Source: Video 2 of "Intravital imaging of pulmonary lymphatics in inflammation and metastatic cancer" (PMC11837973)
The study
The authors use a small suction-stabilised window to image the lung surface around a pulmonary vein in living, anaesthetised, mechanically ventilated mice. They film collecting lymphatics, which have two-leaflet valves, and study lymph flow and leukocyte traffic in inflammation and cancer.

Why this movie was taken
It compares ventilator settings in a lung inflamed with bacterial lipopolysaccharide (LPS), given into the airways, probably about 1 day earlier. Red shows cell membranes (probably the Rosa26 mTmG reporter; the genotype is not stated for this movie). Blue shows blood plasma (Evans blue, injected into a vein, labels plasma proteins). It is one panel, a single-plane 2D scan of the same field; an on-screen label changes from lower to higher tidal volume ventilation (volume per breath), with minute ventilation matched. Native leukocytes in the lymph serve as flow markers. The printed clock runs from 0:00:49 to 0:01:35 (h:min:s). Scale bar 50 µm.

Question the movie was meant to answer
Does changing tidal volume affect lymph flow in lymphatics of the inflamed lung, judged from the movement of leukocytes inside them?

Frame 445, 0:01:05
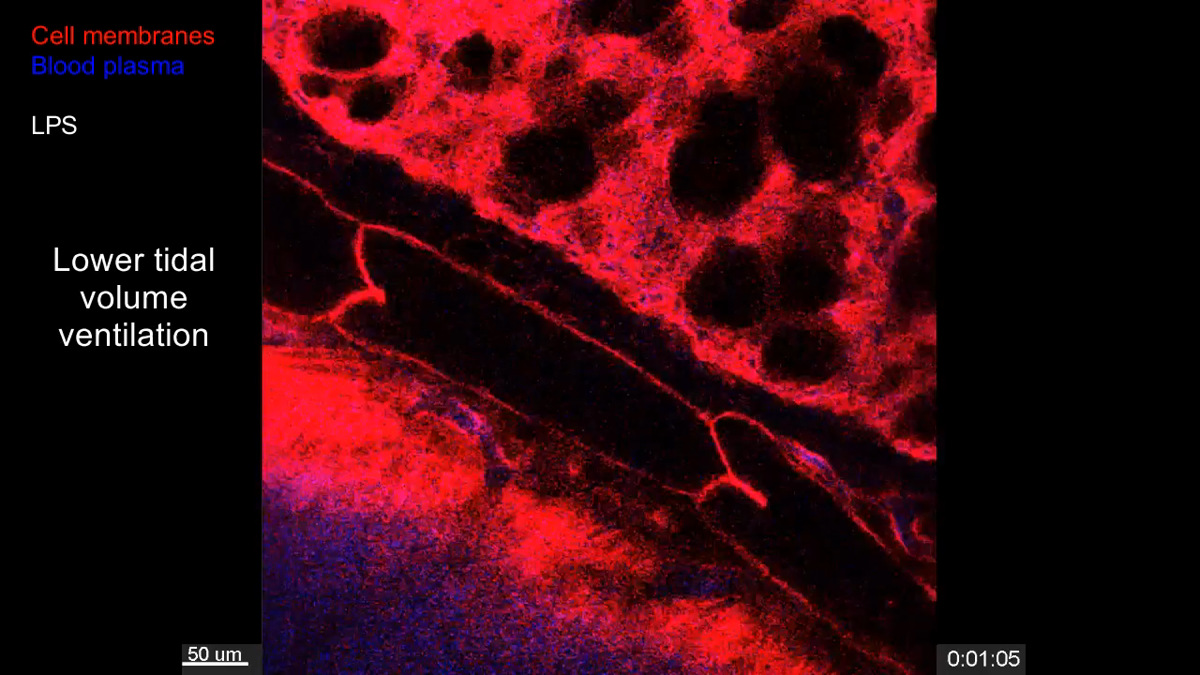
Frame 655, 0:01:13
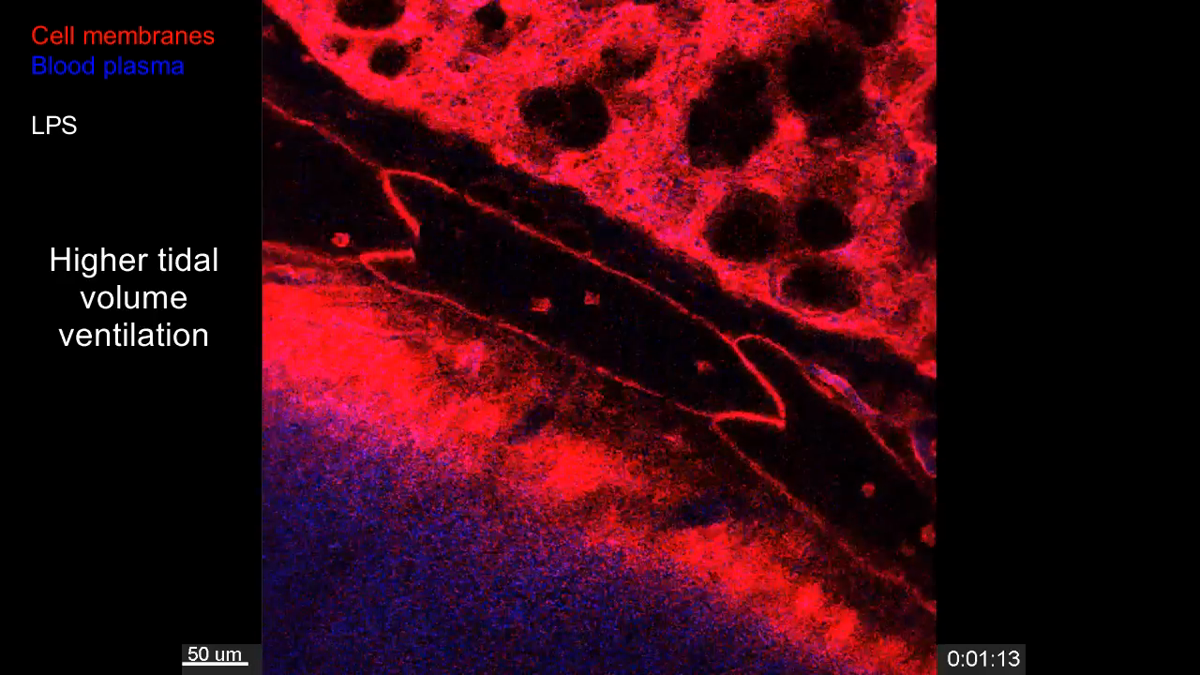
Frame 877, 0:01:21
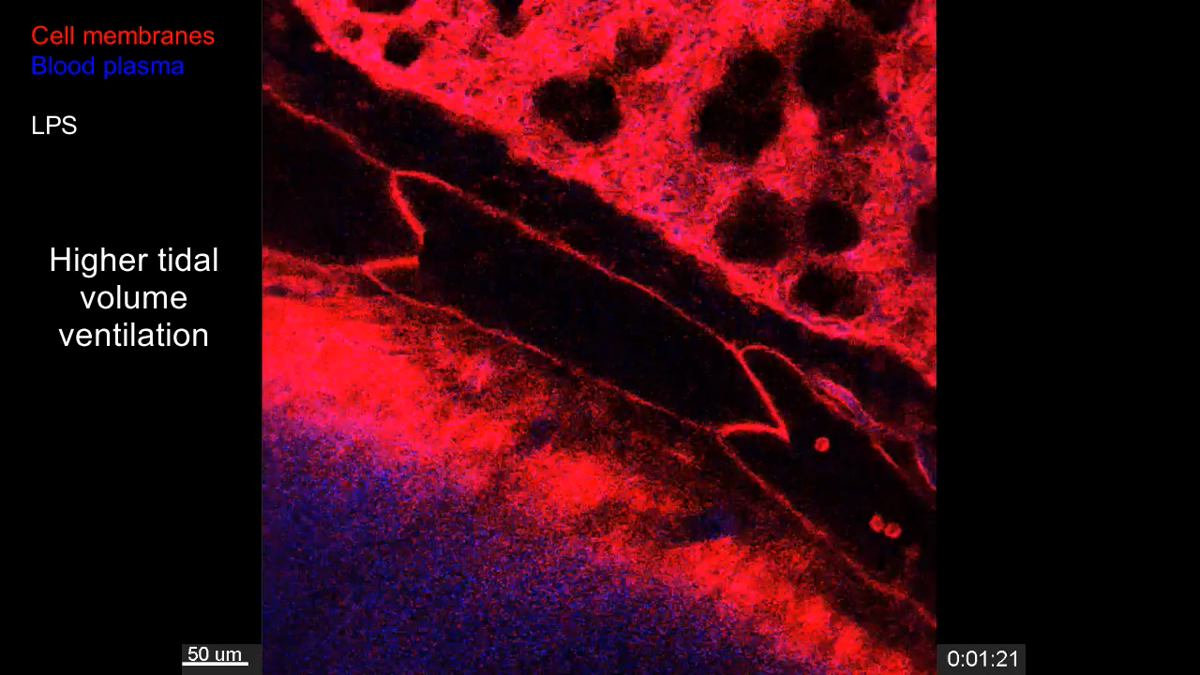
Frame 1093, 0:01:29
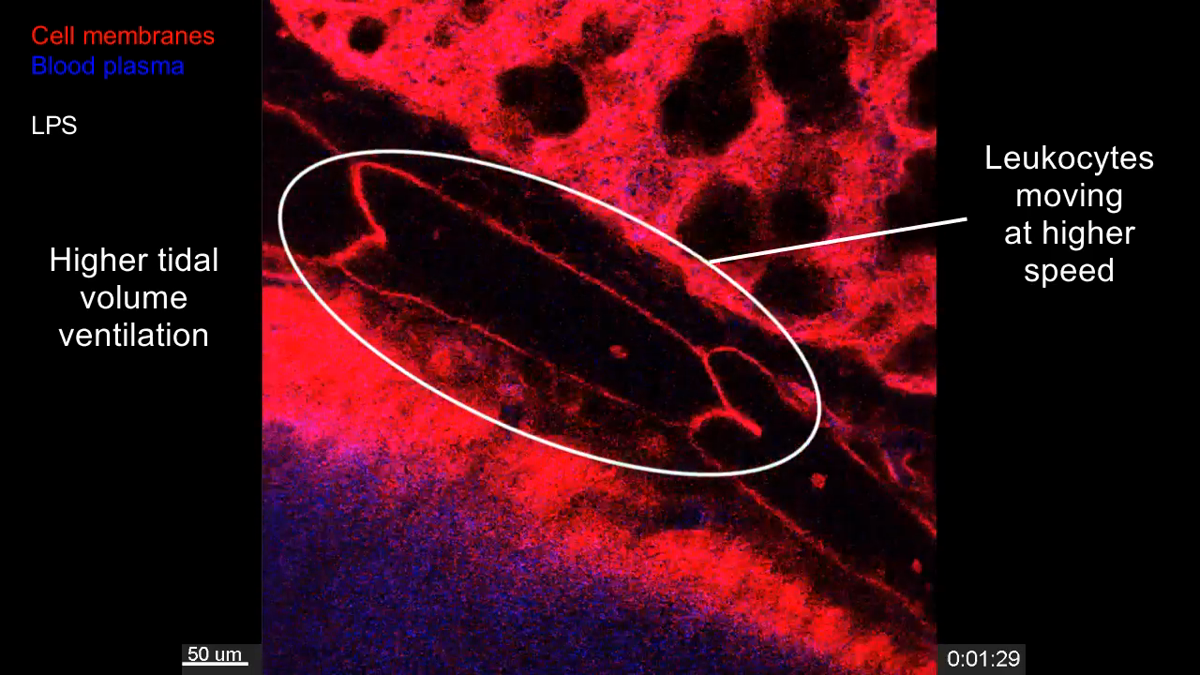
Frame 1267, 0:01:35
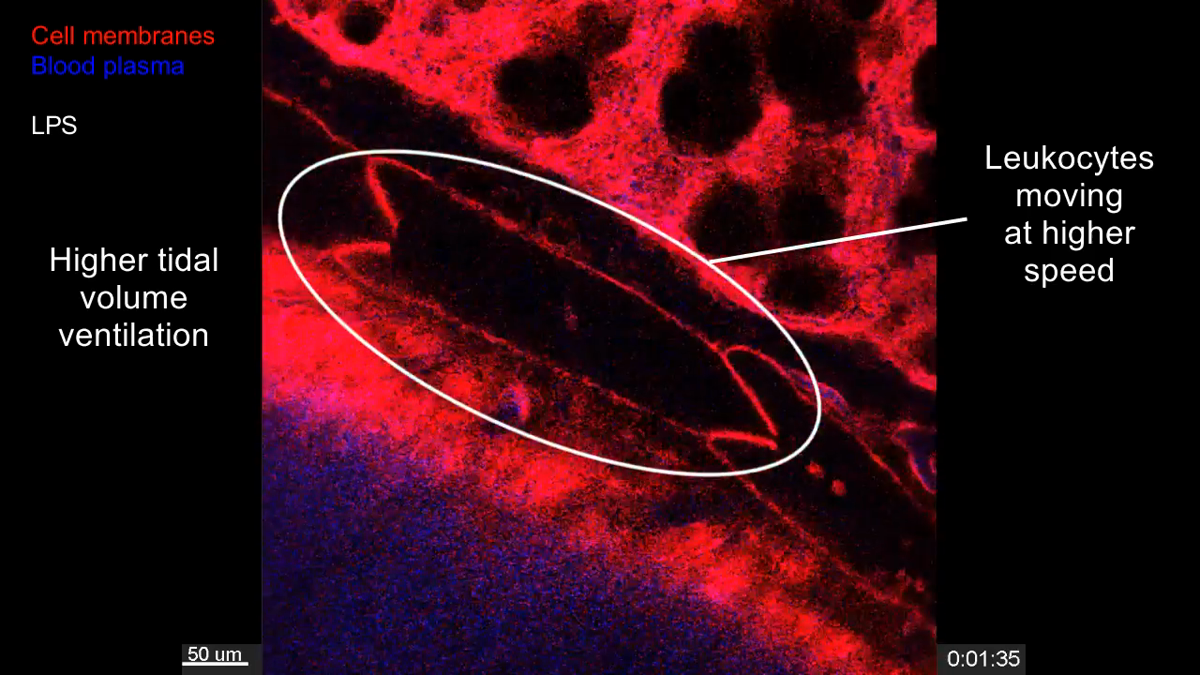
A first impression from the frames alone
Leukocytes become more concentrated in the lymph, not only faster. Seen: at lower tidal volume the segment is nearly always empty in this plane. From about frame 507 it often holds one to three leukocytes, and the kymograph line, which is clear of cell-like spots before the switch, shows them repeatedly until the end. Established: if cell concentration were constant, faster flow would raise the number of cells passing per second but not the number present in the segment at one instant. Inference: larger breaths change the cell content of the lymph in this plane, by flushing stored cells out of upstream vessels or by increasing entry from tissue. A chance pulse is less likely because successive groups arrive over about 27 s.

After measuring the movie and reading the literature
More lymph cells seen after larger breaths
When the ventilator gave an inflamed mouse lung bigger breaths, one stretch of lymph vessel went from nearly empty to usually holding one to three immune cells. So little lymph had flowed past before the switch that this single record cannot show whether the lymph became richer in cells or only moved faster.

Leukocytes in lymph serve here as markers of flow. The first reader noticed that they also became more numerous between two valves when the breaths were enlarged. That is correct in this one recording. With both valves tracked and the lumen held still, the segment averaged 0.09 cells per frame before the switch and 1.77 after; occupied frames rose from 9% to 82%. The optical section did not obviously change: lumen width, wall contrast and background match, and counts do not depend on breath position.

Whether the lymph became more concentrated is not settled. That needs 3D counts, repeated switches and longer records at the lower setting, and none exists here. Faster flow does not change the average number present at one instant, as the reader says, but the average must be sampled. Before the switch, visible cells drifted at 7 µm/s (a downstream group) or 31 µm/s (the one cell that entered the segment), so 18 s renewed the 240-µm segment only about 0.5 to 2.3 times. Afterwards, at 36-57 µm/s, about five lengths passed. Hundreds of near-empty frames are thus one to three independent samples.

At the later density, 2.7 to 5.9 cells should have been seen before the switch; one was. The chance is 0.25 with the slow drift and 0.019 with the fast one. Evidence for ordinary sampling: up to about six cells were visible downstream before the switch, one waited at the upstream edge before the first large stroke, and the segment emptied for about 4 s during larger breaths. Evidence against: the faster drift is the one measured in this segment; all three lumen regions rose, though the other two only about twofold; and cell spacing after the switch is not unusually clumped (variance/mean 0.70). Faster low-volume speeds in the paper's Fig. 2I would also make chance less likely if they applied here.

The first large stroke placed cells in the segment within about 0.1 s. This fits transport from upstream and is too quick for new entry from nearby tissue; later entry is untested. So is decay of a flush.

The paper plots speed only for this comparison, in five mice, and I found no cell concentration there or in the literature searched. My judgement: a real local rise, most likely brief sampling of slowly moving lymph (about 43%), with a flush (27%), movement between streamlines (15%) and increased entry (10%) open. Cells per length of lymph passed, counted in the five existing animals, would be the next test.

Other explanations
1. Flush of cell-rich lymph or stored cells from upstream by large strokes, about 27%. For: one to two cells lie in the segment in the first large breath (frames 508-514). Untested: decay; counts fall from 2.01 (frames 508-877) to 1.54 (878-end), but with only five 5-s blocks this is not evidence of decay.
2. Cells move between streamlines, lying outside the scanned plane at slow flow and remixed by stronger strokes, about 15%. For: the crossing cell is lost near frame 230 partway into the segment; the downstream group fades at frame 361 and cells return by 412. Against: count is independent of breath position. Untested: 3D position.
3. Larger breaths increase entry from tissue and the rise persists, about 10%. For: cells still arrive at the end. Against: the first cells appear within about 0.1 s of the first large stroke, too soon for new entry nearby; this excludes it only as the first cause.
4. Focus, brightness, drift or annotation artefact, about 5%. Against: matching width, wall contrast and background; ellipse masked.
5. Speed alone with perfectly even spacing of cells: rejected, since the local instantaneous count rose about 20-fold.

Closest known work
Nearest paper opened: PMC11837973 (source, read by passages). Same: this movie and comparison, cells faster at higher tidal volume. Different: it gives no number per volume. What is left as new is only the local rise in visible cell number in this one recording, with cause unknown.
Not opened, abstract openings in search results only: PMC11430110 (preprint of the source); PMC3948629 (says lymphatic pump techniques transiently raise cytokines in lymph of animals; cytokines, not ventilation); PMC6440485 (dendritic and T cells arrest and cluster in lymphatic capillaries of inflamed mouse skin; no flow change); PMC12828174 (review of respiration and thoracic duct flow and pressure).
From memory, a lead only: rhythmic compression is reported to raise thoracic-duct leukocyte counts; search 35 did not return that work. Searches 32-37 returned no report of tidal volume changing leukocyte concentration in lung lymph; six searches of titles and abstracts cannot prove absence.

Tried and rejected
Focus or depth change as main cause: matching width, contrast, background and all breath positions. Duplicate frames: none. Ellipse inflated upstream and downstream counts; masked in a check. Whole-field shift registration was replaced by valve tracking; a first script gave no output and was rewritten. Breathing rates from the spectrum are unclear at low volume (peaks at 181 and 226 per min, against 150 in Fig. 2I) and were not used; 84 per min at high volume, against 100 in Fig. 2I. Automatic counts in Video 9 marked wall points and missed a cell. Unusual clumping of cells, my earlier wording, is dropped: variance/mean is 0.70.

